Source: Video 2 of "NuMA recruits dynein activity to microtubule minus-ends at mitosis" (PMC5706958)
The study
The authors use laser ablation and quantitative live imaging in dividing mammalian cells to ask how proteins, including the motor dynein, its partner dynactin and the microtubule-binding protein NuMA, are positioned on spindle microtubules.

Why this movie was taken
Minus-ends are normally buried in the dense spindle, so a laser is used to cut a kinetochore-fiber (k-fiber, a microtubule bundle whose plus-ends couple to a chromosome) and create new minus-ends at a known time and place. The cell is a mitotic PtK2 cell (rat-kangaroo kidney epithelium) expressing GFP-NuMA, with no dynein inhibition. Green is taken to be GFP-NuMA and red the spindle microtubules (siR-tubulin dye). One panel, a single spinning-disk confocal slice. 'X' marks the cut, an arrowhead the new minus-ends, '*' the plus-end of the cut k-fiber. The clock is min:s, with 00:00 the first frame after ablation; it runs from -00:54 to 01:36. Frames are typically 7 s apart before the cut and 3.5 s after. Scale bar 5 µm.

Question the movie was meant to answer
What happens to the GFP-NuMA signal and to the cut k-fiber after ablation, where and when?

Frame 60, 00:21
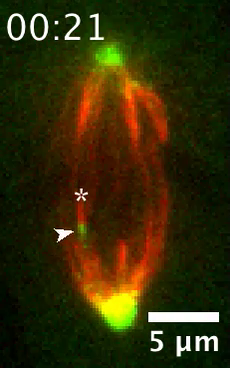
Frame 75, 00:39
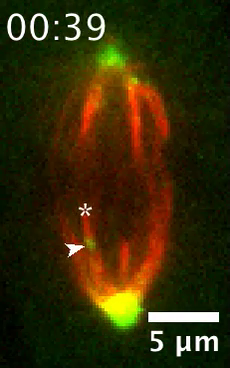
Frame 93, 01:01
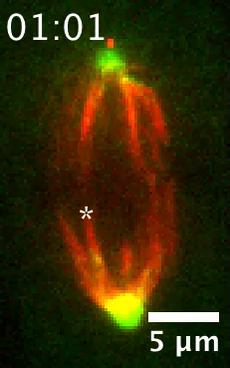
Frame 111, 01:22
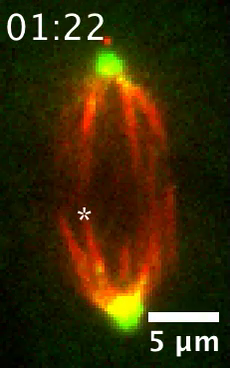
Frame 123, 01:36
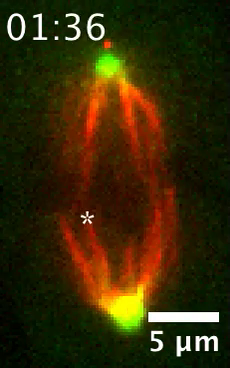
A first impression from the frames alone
The stub's two ends uncouple: NuMA keeps moving poleward while the plus-end stalls. Seen: until about 00:39 the stub moves as a unit, with plus-end and NuMA spot about 2.4 µm apart. The plus-end then nearly halts, while the NuMA spot moves on to about 4.1 µm away by 01:22. Inference: a stub of that length would need plus-end assembly near 2.4 µm/min, fast for a PtK k-fiber. It could be tension-stimulated assembly at the kinetochore, stub microtubules sliding apart, or NuMA–motor complexes leaving the original minus-ends and walking on along neighbouring microtubules. The switch falls close to the merge with pole-connected microtubules, so a change in load or track may trigger it. The last explanation would mean late NuMA no longer reports minus-end position.

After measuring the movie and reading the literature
Cut fiber grows as it rejoins the spindle
In one filmed cut, the chromosome-attached stub first moves toward the pole with little change in length, then its chromosome end pauses while its NuMA-marked end carries on, so that it gains 1.0 to 1.6 µm, most probably by the regrowth of cut fibers already described in print.

What cannot be tested comes first: this movie has no tubulin mark, kinetochore label or z-stack, so where the stub gains length, and why, is not seen. The constant-then-switch pattern occurs in 1 of 4 cut sites and in none of the 3 outside this movie.

A k-fiber stub cut from its pole is hauled back by motors at its new minus-ends. For about 40 s this one moves almost as a rod: plus-end marker and NuMA spot approach the pole together at 4 µm/min, 2.33 ± 0.06 µm apart. By the red half-max edge it already lengthens slightly, by 0.75 µm/min. Then the ends separate by 1.0-1.1 µm measured on tubulin, or 1.6 µm measured from the asterisk, which drifts off the tubulin edge. The gain is concentrated between about 40 and 60 s, though a simple hinge model is not clearly better than a line for the tubulin measures. The plus-end's stall is also shorter than claimed: on tubulin it lasts from about 43 to 57 s, after which that end creeps poleward. NuMA keeps its speed through the step and slows afterwards.

During the step the NuMA spot stretches, dims and re-forms with about 17% less signal. A mostly conserved cluster favours microtubule ends still carrying NuMA, but some splaying of ends or loss of NuMA is not excluded. A fiber coming into focus warns of slight tilt. Red overlap with pole-connected fibers is reached only about 10 s after the ramp begins, so the merge is not supported as the trigger.

Elsewhere, Video 3's second site lengthens by about 2 µm from the start, approximately; its first site hardly changes; Video 1 gains about 0.5 µm.

The source paper shows this cell in Figure 1D, with a bending kymograph, but in what I read and viewed does not measure stub length over time. Later work in the same cell type supplies the probable cause: transported stubs grow 0.85 µm/min on average, and photomarks place the growth at the plus-end. This stub's average, 1.3-1.6 µm/min, is above that mean, and its step, at 3.4-5.1, well above, so part of the step may be spot reshaping.

Verdict: the separation is real but smaller and briefer than claimed, and is most probably ordinary regrowth at the chromosome end. Only its timing, in one stub, is left as possibly new.

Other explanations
(1) Stub microtubules slide apart or minus-ends separate into subsets: about 15%. For: spot stretches, faint second patch; distal red falls from about 90-104 to 72-86. Against: pure sliding to 3.5-4.0 µm should leave about 60-68% of the density; distal red at 61-75 s is 84-96% of its 39 s value and 73-83% of its 36 s peak. Not normalised for focus or bleaching.
(2) NuMA-dynein leaves the minus-ends and walks on: about 5-8%. For: NuMA keeps 4-5 µm/min through the step, and signal dips and ends about 17% lower. Against: the spot re-sharpens, leaves no bright spot at the expected old end, and then slows. Not excluded.
(3) Tilt or focus as main cause: about 5%. For: a left fiber comes into view and the upper pole shifts near the switch. Against: rotation alone would need about 53° initial tilt in one confocal slice. May contribute; no z-stack.
(4) Marker misplacement as the whole effect: about 3%. It inflates the effect by about a third, but all three length measures still rise.

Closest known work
Nearest, opened: PMC10348741. Same: PtK2, laser-cut k-fiber stubs transported poleward while growing 0.85 ± 0.09 µm/min; photomarks show minus-end loss is suppressed and plus-end dynamics must increase. Differs: 5-min average, tubulin label, no NuMA; no constant-length phase or switch in the passages read. Left as new: only the timing, in one stub.
PMC5706958 (source, opened): shows the event, does not measure it in the passages read.
PMC6635507 (passages opened): times re-anchoring of cut k-fibers in LLC-PK1; no stub growth measurement in the passages seen.
PMC7117910 (listed only, not opened): microneedle pulling on k-fibers.
Elting 2014 and Sikirzhytski 2014, the primary transport papers, were not found and not read; they may contain the same timing.

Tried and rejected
First marker template locked onto the arrowhead and was replaced. Half-max edge is biased by the late ramp, so a fixed threshold was added; both are reported. Sister-fiber end too blurred for an inter-sister distance. Frame 87 spot fit (width at its bound) and fits after 83 s unreliable. Image drift rejected: lengths are internal to the stub. NuMA leaving its ends ranked low, not excluded. The merge as trigger dropped as a claim: its red overlap follows the ramp onset. Searches for Hec1 and Kif15 k-fiber ablation papers gave nothing usable.

